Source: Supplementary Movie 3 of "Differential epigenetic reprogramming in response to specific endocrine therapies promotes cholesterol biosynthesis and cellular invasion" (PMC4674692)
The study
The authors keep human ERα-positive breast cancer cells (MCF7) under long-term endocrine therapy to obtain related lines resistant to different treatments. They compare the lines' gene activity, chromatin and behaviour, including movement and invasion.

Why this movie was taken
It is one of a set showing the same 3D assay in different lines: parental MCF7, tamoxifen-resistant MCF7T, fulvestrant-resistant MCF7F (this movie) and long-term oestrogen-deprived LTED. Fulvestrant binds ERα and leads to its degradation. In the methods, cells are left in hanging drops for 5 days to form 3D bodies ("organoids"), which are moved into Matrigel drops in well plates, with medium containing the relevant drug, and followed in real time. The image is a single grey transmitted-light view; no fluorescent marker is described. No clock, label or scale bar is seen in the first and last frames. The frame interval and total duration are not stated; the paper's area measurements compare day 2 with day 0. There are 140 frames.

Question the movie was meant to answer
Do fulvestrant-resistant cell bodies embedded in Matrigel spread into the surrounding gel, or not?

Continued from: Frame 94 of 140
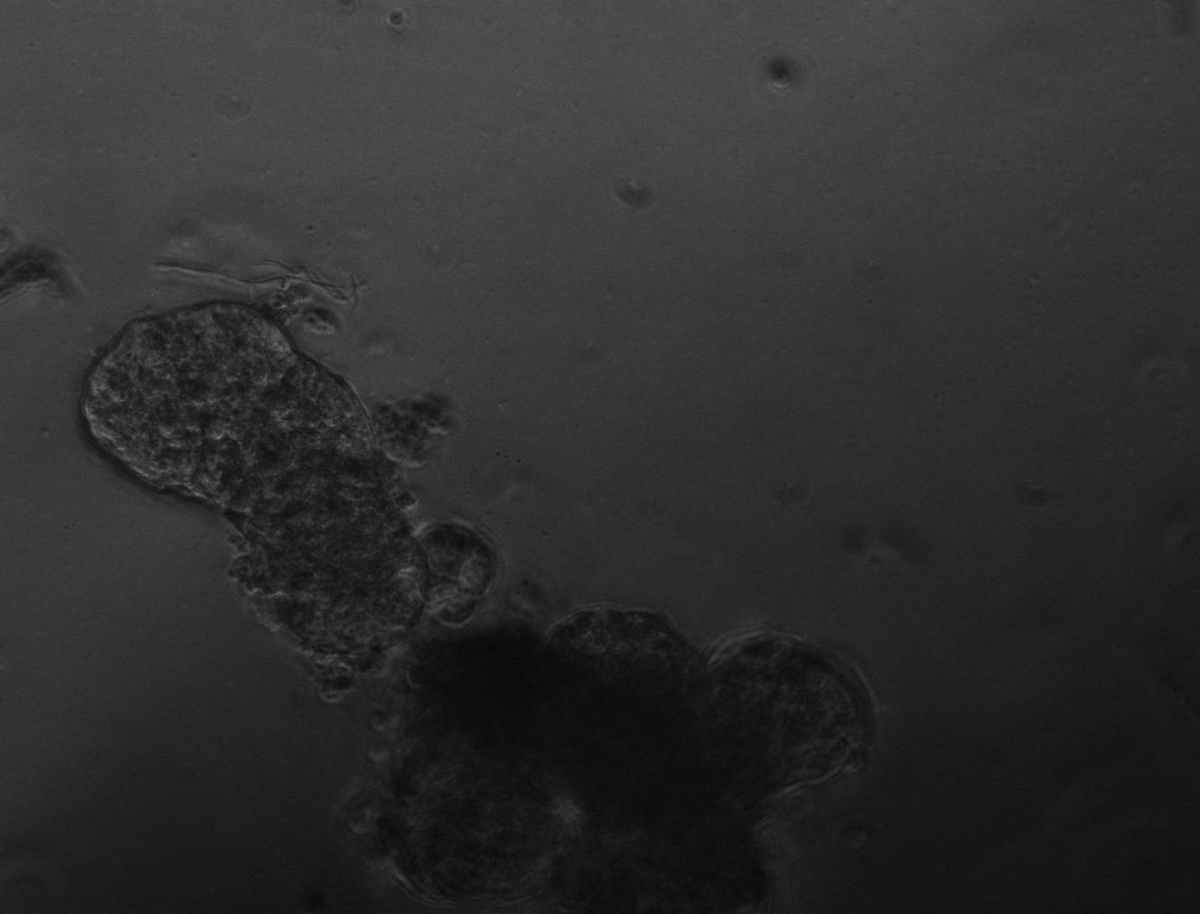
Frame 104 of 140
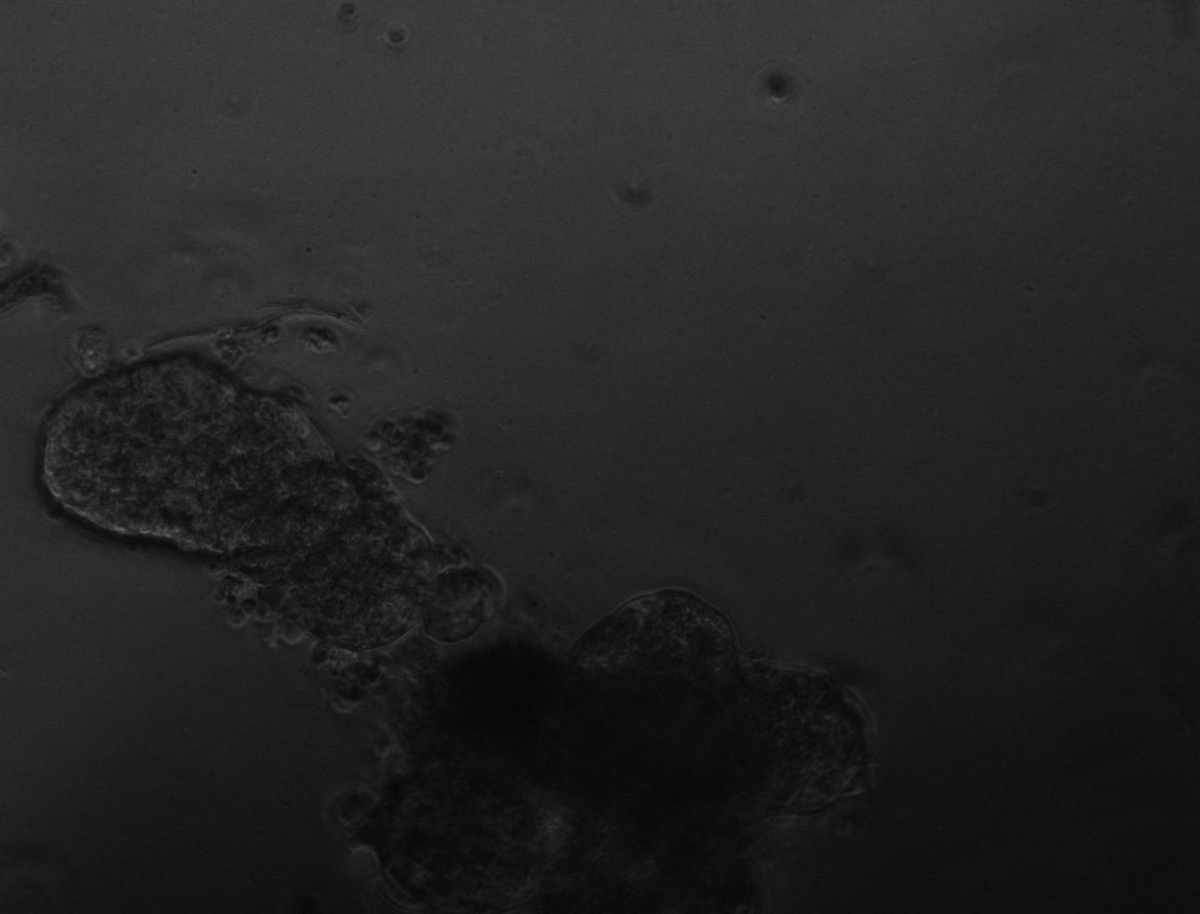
The chain is pivoting about its attached end rather than spreading. The end lobe sinks and swings steadily outward, about three times farther than the loose bodies drift, while the middle lobe hardly moves and the chain's overall length barely changes. Uneven tension through the cell contacts could turn it, as could settling or tilting in soft gel; the smooth, unbroken rim argues against cells crawling out. The groove between end and second lobe sharpens as the chain turns, so that junction is not fully remodelled.

The upper lobe of the large mass starts to stand out from its neighbours. Its dome rises abruptly and then holds its height while the outer lobe beside it and the gel keep sinking. Focus may explain the first jump, but a lobe that stays up against the drift is probably rising or rolling out of the mass as a whole body.

The side bud loses its distinct compartments and flattens, probably compressed against the middle lobe, although focus contributes. Two round bodies come into view where the end lobe's upper rim is drawing away, and the fibre now lies along that rim. They may be shed cells or material rising into focus; neither moves outward like an invader. No strand enters the Matrigel.

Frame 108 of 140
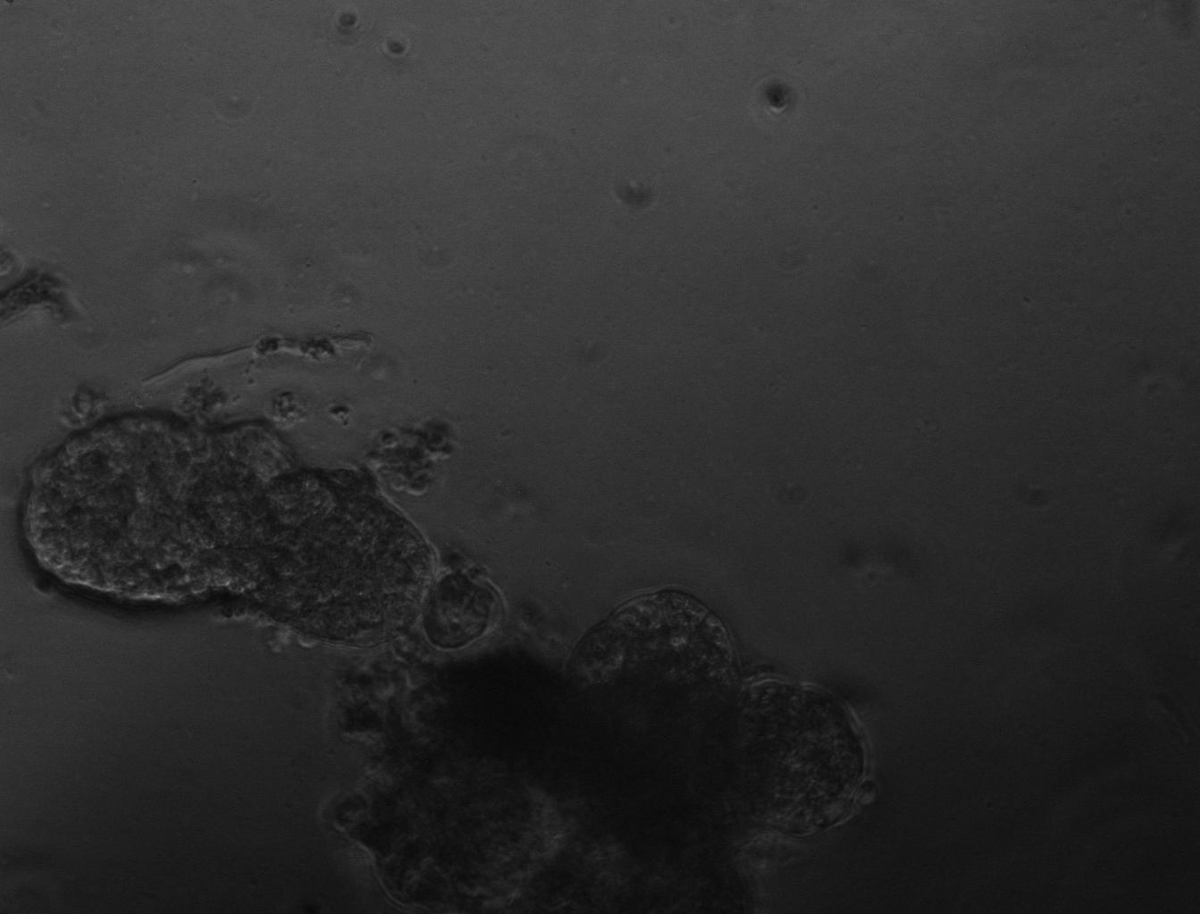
The chain keeps pivoting as a cohesive unit, now faster, and still without invading. The end lobe turns steadily away from the fibre while the side bud at the base barely moves, and the distance between them stays the same, so this is rotation rather than outward growth. The fibre and its two attached round bodies shift only about as much as the gel's loose bodies, which supports my reading that it is passive material. A small round-cell cluster beneath it travels with the lobe instead, suggesting it still adheres to the rim. Uneven junctional tension could turn the chain, but settling in soft gel would too.

A shoulder and two recesses emerge along the chain's upper flank over several frames. Rolling probably exposes more of the incompletely merged boundary between the two upper lobes; uneven contraction is also possible. The rounder bud and sharper outer lobe of the mass largely reflect focus. No strand leaves the visible rims.

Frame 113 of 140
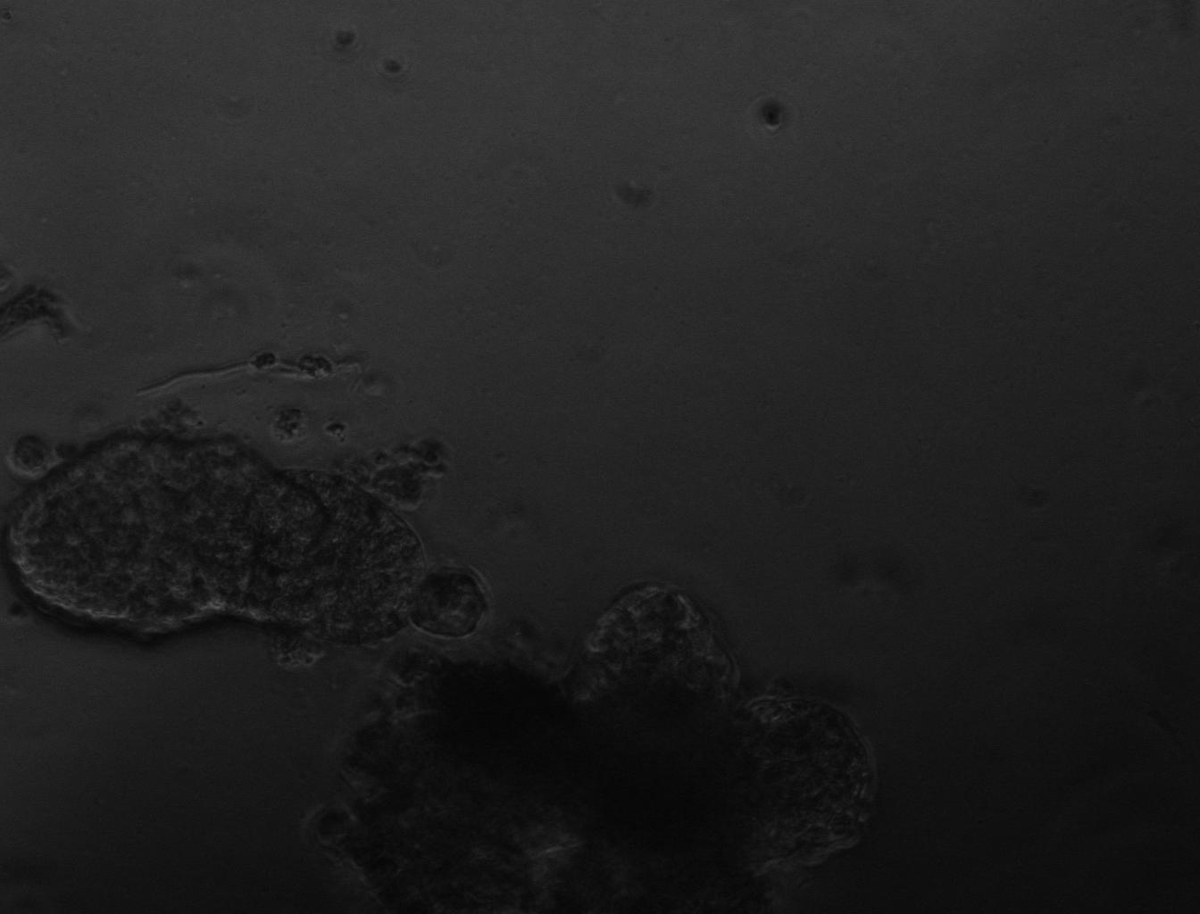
The chain keeps pivoting as a cohesive unit, while its outline becomes more continuous. The end lobe sinks and swings outward about twice as far as the gel's loose bodies. The side bud instead shifts slightly upward against that drift, still touching the middle lobe, as a narrow space widens between it and the large mass. The chain therefore seems to tip like a lever about the middle lobe, whether from uneven junctional tension or from settling in soft gel.

The shoulder and recesses on the upper flank fill in over successive frames, leaving a smoother border, though the lower waist persists. Cohesion and cortical tension may have done this, but rolling could again hide the groove, so fusion stays undecided.

A round body slides along the end lobe's outer rim, mostly early on, farther than the rim or the neighbouring clinging cluster. It stays against the surface, so rolling or passive carriage is likelier than invasion. No strand enters the Matrigel.

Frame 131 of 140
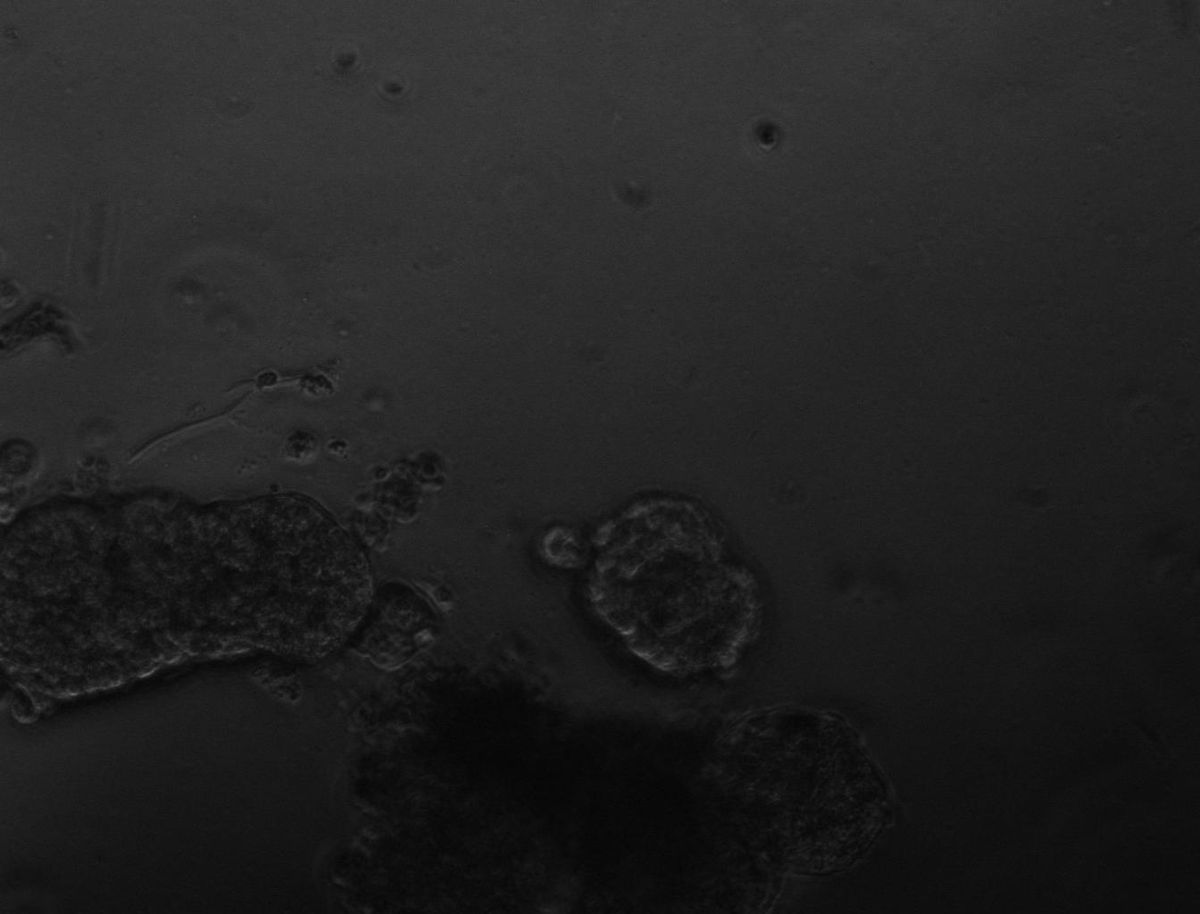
The large mass is losing its upper lobe as a whole body rather than sending cells into the gel. The lobe rises steadily against the downward drift of most loose bodies, and by the end a clear gap lies beneath its rounded lower border. My earlier view of it as part of one cohesive mass was too strong: it was probably a weakly joined neighbour, now freed by contraction, rolling or buoyancy, though contact at another depth may remain. Its rim shows bumpy, rounded cells, partly through focus, and a small round body emerges at its side but stays touching it. Neither forms a strand.

The chain slides away from the mass until its end lobe leaves the field. The side bud finally follows the middle lobe, which supports real adhesion. The upper-flank groove returns and then shallows, so fusion remains incomplete. The fibre's near end tilts with the chain, so it is not simply drifting with the gel and may be tethered there. No invasive strand is visible.

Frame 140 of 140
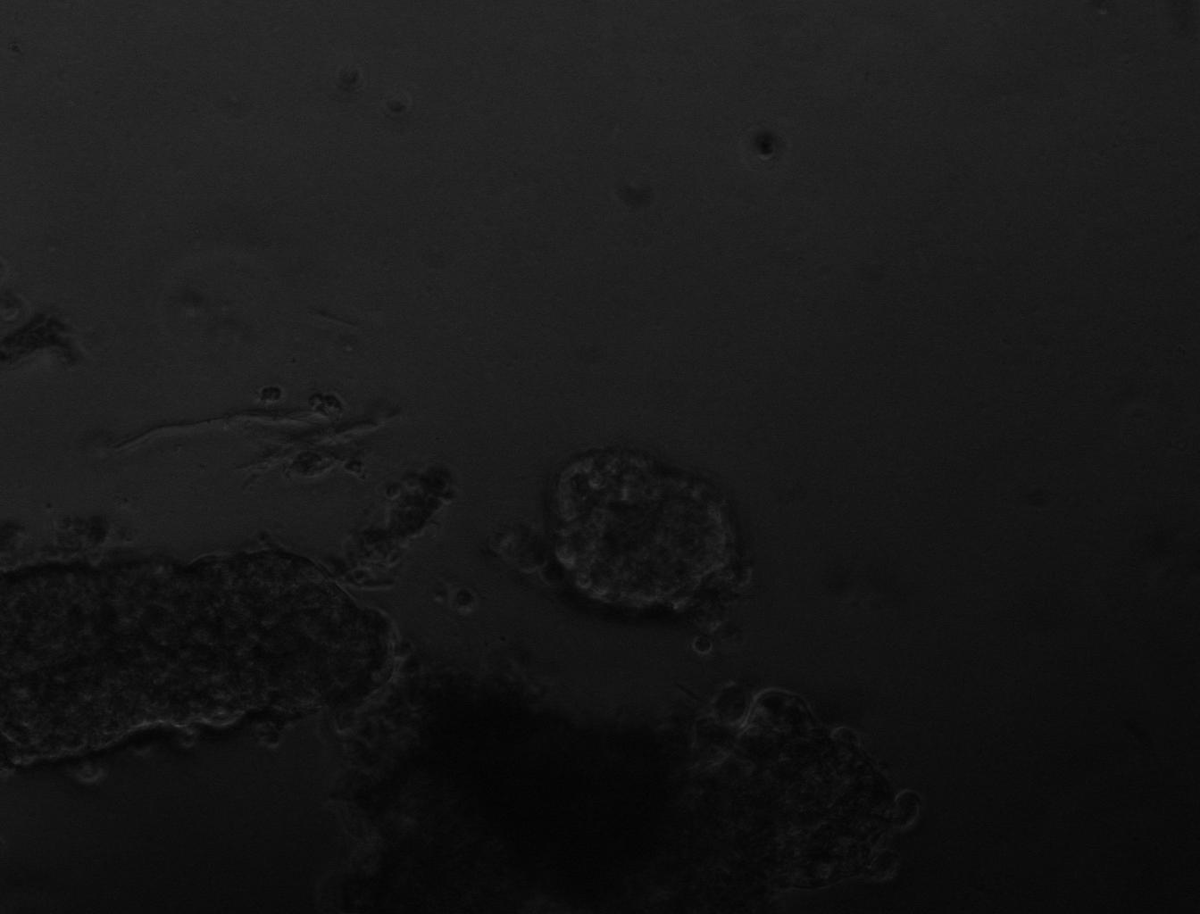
The cell bodies end the movie still cohesive, rearranging more than invading. The chain sinks much farther than the gel's loose bodies, and its end advances across the side bud, which narrows within a few frames from a distinct lobe to a thin cap. The chain probably slid over the bud or pressed it flat; adhesive spreading or fusion could look similar, but a dark border crossing the bud favours overlap.

The detached lobe keeps rising against the drift and rounds up, as cortical tension would produce. Small round bodies emerge beside this lobe, along the chain's lower flank and as clear, blister-like bulges around the outer lobe. Blebbing, swelling or shedding of surface cells is plausible, but focus also changes. None becomes a strand.

Near the end, the fibre appears within a branched fan, and a short straight line shows at the chain's tip. Similar rods and wisps flash up elsewhere in the gel, several of them for a single frame and touching no cell body. This suggests loose fibrous material moving or entering focus rather than growth from the tissue, though thin protrusions at the tip cannot be excluded. Overall, I find no clear, sustained invasion of the Matrigel by these fulvestrant-resistant cells.

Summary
Fulvestrant-resistant MCF7 cells form cohesive multicellular bodies, probably held by E-cadherin junctions and contractile cortical actin; in MCF7 cells, weakening surface E-cadherin by removing keratin 19 loosens cell contacts and raises Matrigel invasion (PMC7801129). To invade, rim cells would have to grip the Matrigel and push out protrusions or strands. Time can be given only by frame number.

At frame 1, rounded lobes form a chain attached to a large, many-layered mass. By about frame 18 the two outermost lobes have fused into one body, which draws up the chain's end beyond what gel drift explains. The remaining lobes then share more of their border: a narrow neck above the middle lobe at frame 22 is nearly as wide as the lobes by frame 113, while the chain's length barely changes. Adhesion and cortical tension probably drive this, but a groove between the upper lobes keeps reappearing (frames 93–131), so fusion is incomplete. Meanwhile the chain pivots about its attached end, slowly from about frames 22–45 and fastest at frames 100–113, by roughly 80 degrees in all. An upper lobe of the large mass rises from about frame 94 and has separated by frame 131. The side bud narrows late as the chain's end advances across it. Small round bodies gather at several rims, but the tissue moves mainly as whole bodies.

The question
I saw no clear, sustained spread of these cells into the gel. Rims that can be seen well stay rounded and strand-free at frames 22, 67, 94 and 113. The strands that do appear lie free in the gel, come and go abruptly, or drift with it; similar unattached wisps lie in the gel of the tamoxifen-resistant movie. Displacement of whole lobes is not invasion.

The companion movies show what the alternatives look like. Long-term oestrogen-deprived cells push ragged sheets out of a smooth body from about frame 40 and nearly fill the field by frame 120. Parental MCF7 lobes fuse into one smooth body by about frame 60, which then enlarges without strands. The fulvestrant-resistant bodies resemble the parental ones in their rounded rims and fusing lobes, without that enlargement into one large body.

The answer leans toward no. The field dims to about a third of its starting brightness, focus varies, parts of the tissue leave the field, and the late fibrous fan could hide thin protrusions. The bodies also move so freely that some may not have gripped firm matrix. One movie per line cannot establish a difference between lines. In other work, fulvestrant treatment raised Matrigel invasion of MCF7 cells (PMC7771710), but that was treatment of endocrine-sensitive cells, not a long-term resistant line.

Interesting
1. Chain lobes that began as beads became nearly one cylinder (frames 1, 22, 63, 113), while another lobe separated from the mass. Adhesion or tissue fluidity may differ between bodies. I am sure the outermost pair merged and moderately sure of the rest, since focus changes the apparent grooves. Mixing two fluorescently labelled populations, confocal stacks and E-cadherin or myosin inhibition would test it.

2. Clear, blister-like bulges and round bodies became prominent at rims by frame 140, and the side bud showed rounded compartments at frame 94. These could be blebs, dying cells or fluid-filled cavities. I am fairly sure they exist, unsure of their nature. Caspase and membrane-integrity dyes, with lumen markers such as apical podocalyxin, would separate these.

3. The chain swung through most of a right angle at nearly constant length, about half of it before frame 94, and past the drift of loose bodies. Uneven contraction, or weak attachment in soft gel, could explain it. I am sure of the motion, not its cause. Beads in the gel, blebbistatin, integrin-blocking antibodies and dead-cell bodies as controls would tell active pulling from settling.

